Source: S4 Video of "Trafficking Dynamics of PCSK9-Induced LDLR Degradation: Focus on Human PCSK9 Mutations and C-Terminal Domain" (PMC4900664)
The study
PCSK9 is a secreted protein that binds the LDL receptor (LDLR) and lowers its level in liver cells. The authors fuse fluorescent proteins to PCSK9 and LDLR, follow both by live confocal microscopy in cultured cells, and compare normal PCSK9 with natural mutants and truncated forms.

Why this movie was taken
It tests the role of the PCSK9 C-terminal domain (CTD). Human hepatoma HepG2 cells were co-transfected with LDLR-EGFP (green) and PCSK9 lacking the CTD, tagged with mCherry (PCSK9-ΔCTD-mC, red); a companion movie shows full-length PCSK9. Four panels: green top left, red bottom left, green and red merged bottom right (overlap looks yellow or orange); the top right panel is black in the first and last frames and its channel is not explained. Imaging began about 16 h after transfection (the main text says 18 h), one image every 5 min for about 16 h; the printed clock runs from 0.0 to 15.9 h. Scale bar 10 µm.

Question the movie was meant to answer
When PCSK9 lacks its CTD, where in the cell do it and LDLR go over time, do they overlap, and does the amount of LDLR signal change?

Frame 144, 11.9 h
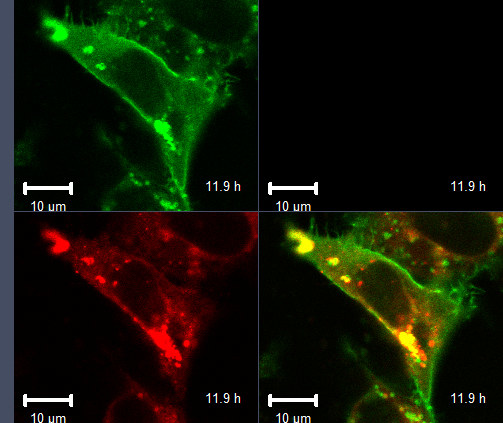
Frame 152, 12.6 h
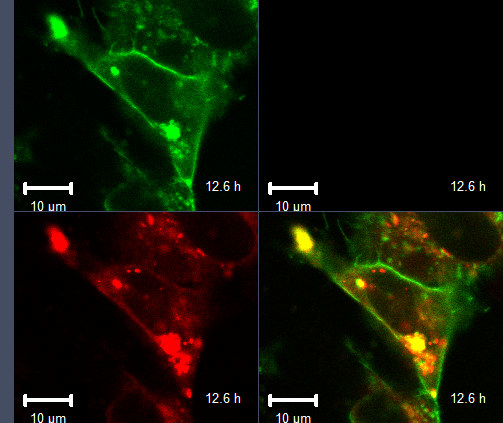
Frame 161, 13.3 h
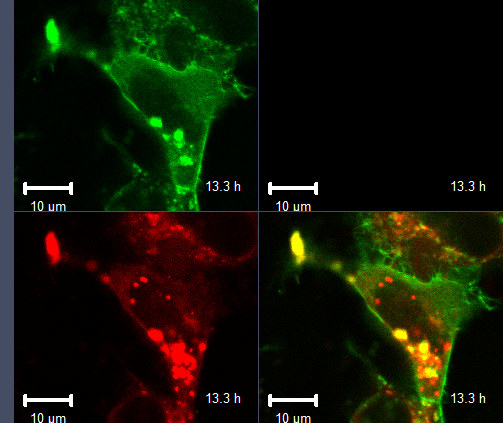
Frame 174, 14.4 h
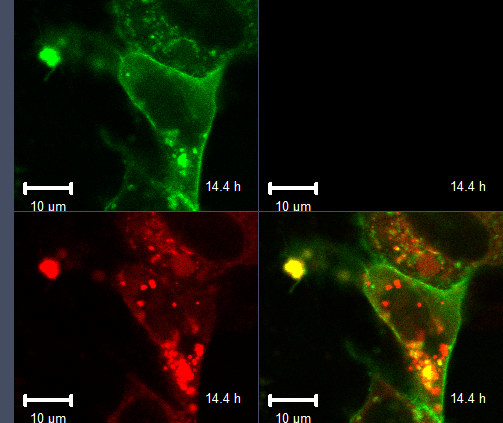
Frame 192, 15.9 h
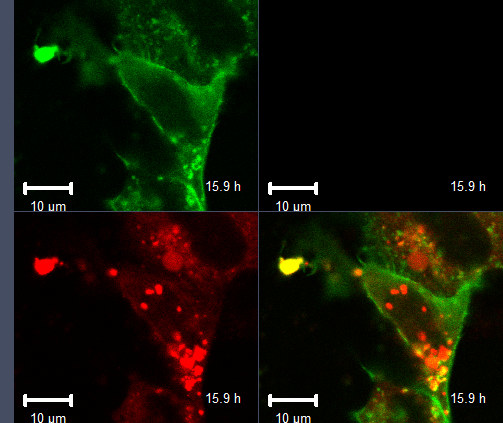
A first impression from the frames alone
A round LDLR-poor compartment in the neighbour gradually fills with PCSK9-ΔCTD-mCherry. Seen: a smooth round body, a few micrometres wide, is dim at 12.3 to 13.2 h, clearly mCherry-filled by 14.4 h and still so at 15.9 h. It has no matching LDLR. Its fill is even, unlike the punctate endosomes around it. Known: HepG2 cells can form bile-canaliculus-like apical lumens, and overexpressed secretory proteins can fill dilated ER. Inference: it could be an apical lumen or vacuole receiving secreted PCSK9-ΔCTD, a swollen ER cisterna, or a small second nucleus holding freed mCherry. Each would mean a PCSK9-ΔCTD route separate from LDLR. A focus change may add to the rise.

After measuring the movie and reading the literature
A round body in one cell turns red
In one liver-derived cell, a smooth round body about 4 to 5 micrometres wide became steadily redder over the last two hours of the movie; it may have concentrated what it already held rather than received more, and the images cannot say whether it is a vacuole or a small nucleus.

What cannot be tested comes first: the movie has one plane, two colours and no organelle marker, so neither the body's identity nor inflow versus concentration can be settled. Everything below concerns one body in one cell in the only ΔCTD movie.

The late brightening is real. From 14.2 to 15.9 h a smooth round body 4-5 um wide rises in red from 119 to 166, unsaturated, while its green stays near 50 and then falls slightly. The trend is strong (rho 0.95), whole-field red is flat, and the body stands out against darker surroundings. Gain or haze does not explain it.

The story before 14 h is weaker. A bigger, dimmer, sometimes angular body sits near the same place from about 12 to 13.3 h. Between frames 161 and 169 the plane changes: frame similarity drops, the neighbouring oval's section shrinks by about a third and recovers, and green rises along with red. The outline is lost. One object throughout is likely, not shown.

'Filling' is not the required reading. The early body was already red. Edge measurements hint that the late body shrinks as it brightens (p 0.055), though a free fit shows no shrinkage. The estimated red content does not rise over 171-192 (p 0.07), but its late mean is about 1.4 times the early values, measured with another edge rule; some inflow remains possible. I favour a vacuole concentrating mCherry it already held (about 40%). Shrinking macropinosomes brighten this way, though within minutes, and mCherry can outlive its partner in lysosomes. A small condensing nucleus with freed mCherry is the main rival (about 27%): one nucleus in the D374Y movie fills with red, but the large oval here never does. Two objects exchanged by the focus shift come next (about 18%).

A route separate from LDLR does not follow. EGFP is on LDLR's cytosolic tail, so a vacuole's inside should look green-poor anyway. The rim is greener than both sides in only 5 of 15 late frames, which decides nothing.

None of three other movies shows such a body, but none carries ΔCTD. The paper prints the end state in Fig 5B without comment; retrieved text describes only colocalised puncta. The nearest known result is macropinosome shrinkage (PMC9203271). What is left as new is a single undescribed body, of low interest without a z-stack, markers and photobleaching.

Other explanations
1. Small or second nucleus, or micronucleus, holding freed mCherry and condensing: about 27%. For: nucleus-like early size, angular shape and red level (about 43, against 43-50 in the upper cell's nucleus); 1 nucleus in S1 fills with red; no steady green rim. Against: the large oval, if a nucleus of the same cell, stays at red 15-21 with no trend (rho -0.15, p 0.60), whereas free mCherry should enter both; final red is about twice its surroundings. Whether oval and body share a cell is not proven.
2. Two objects exchanged by focus and cell movement at 161-169: about 18%. For: a plane change is measured and the outline is lost there; the content estimate steps up by about 1.4. Against: roughly continuous position. It would not explain the later 40% brightening.
3. Dilated ER or inclusion receiving new ΔCTD: about 10%. For: ΔCTD is less Golgi-localised (Fig 6C), even fill. Against: content does not rise over 171-192; no resolved link to the ER.
4. Apical, canaliculus-like lumen: about 3%. Near a contact, but from 171 cytoplasm and puncta lie between body and contact, with no bright LDLR border.
5. Pure haze, gain or cytoplasmic dome: about 2% for 171-192; it probably explains much of the 161-169 jump.

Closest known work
Nearest: PMC9203271 (opened): macrophage macropinosomes shrink to about 20% volume in 10 min while luminal dextran rises about 50%. Same direction of change; far faster, different cell and cargo, and shrinkage proven there but not here. PMC4900664 (source, opened): same cell printed, body unmentioned. PMC3931630 (opened): mCherry cleaved from NPC2 in lysosomes; explains red without the partner, no large shrinking body. PMC13399571 (opened in part): cytosolic mCherry in nuclei, HepG2 and HeLa studied; supports the nuclear rival. PMC10138374 (listing only): secretion into bile duct-like structures in HepG2, a lead for the lumen rival. Left as new: only the description of this single body in a ΔCTD-expressing cell.

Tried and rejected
Free disk-edge fits hit bounds in some early frames and were pulled toward the red cluster; they contradict shrinkage and are reported as such. Edge radii at 163-169 are not used (outline unresolved). Half-height radii at 170 and 174 failed because recentring slipped onto the cluster; both were left out of a check. The blob detector found the main body (about 169-190) but also fired on S1's red-filled nucleus, S3's ordinary perinuclear red, and other places in the main movie; at radius 13 it gave 1/49 in S3 and 0/50 in S2, so it screens but does not identify. Its first run stopped on an array mismatch and was repeated. The LDLR-rim test was inconclusive (5 of 15). A gain change was rejected by flat whole-field red. S2's scale bar could not be read automatically.

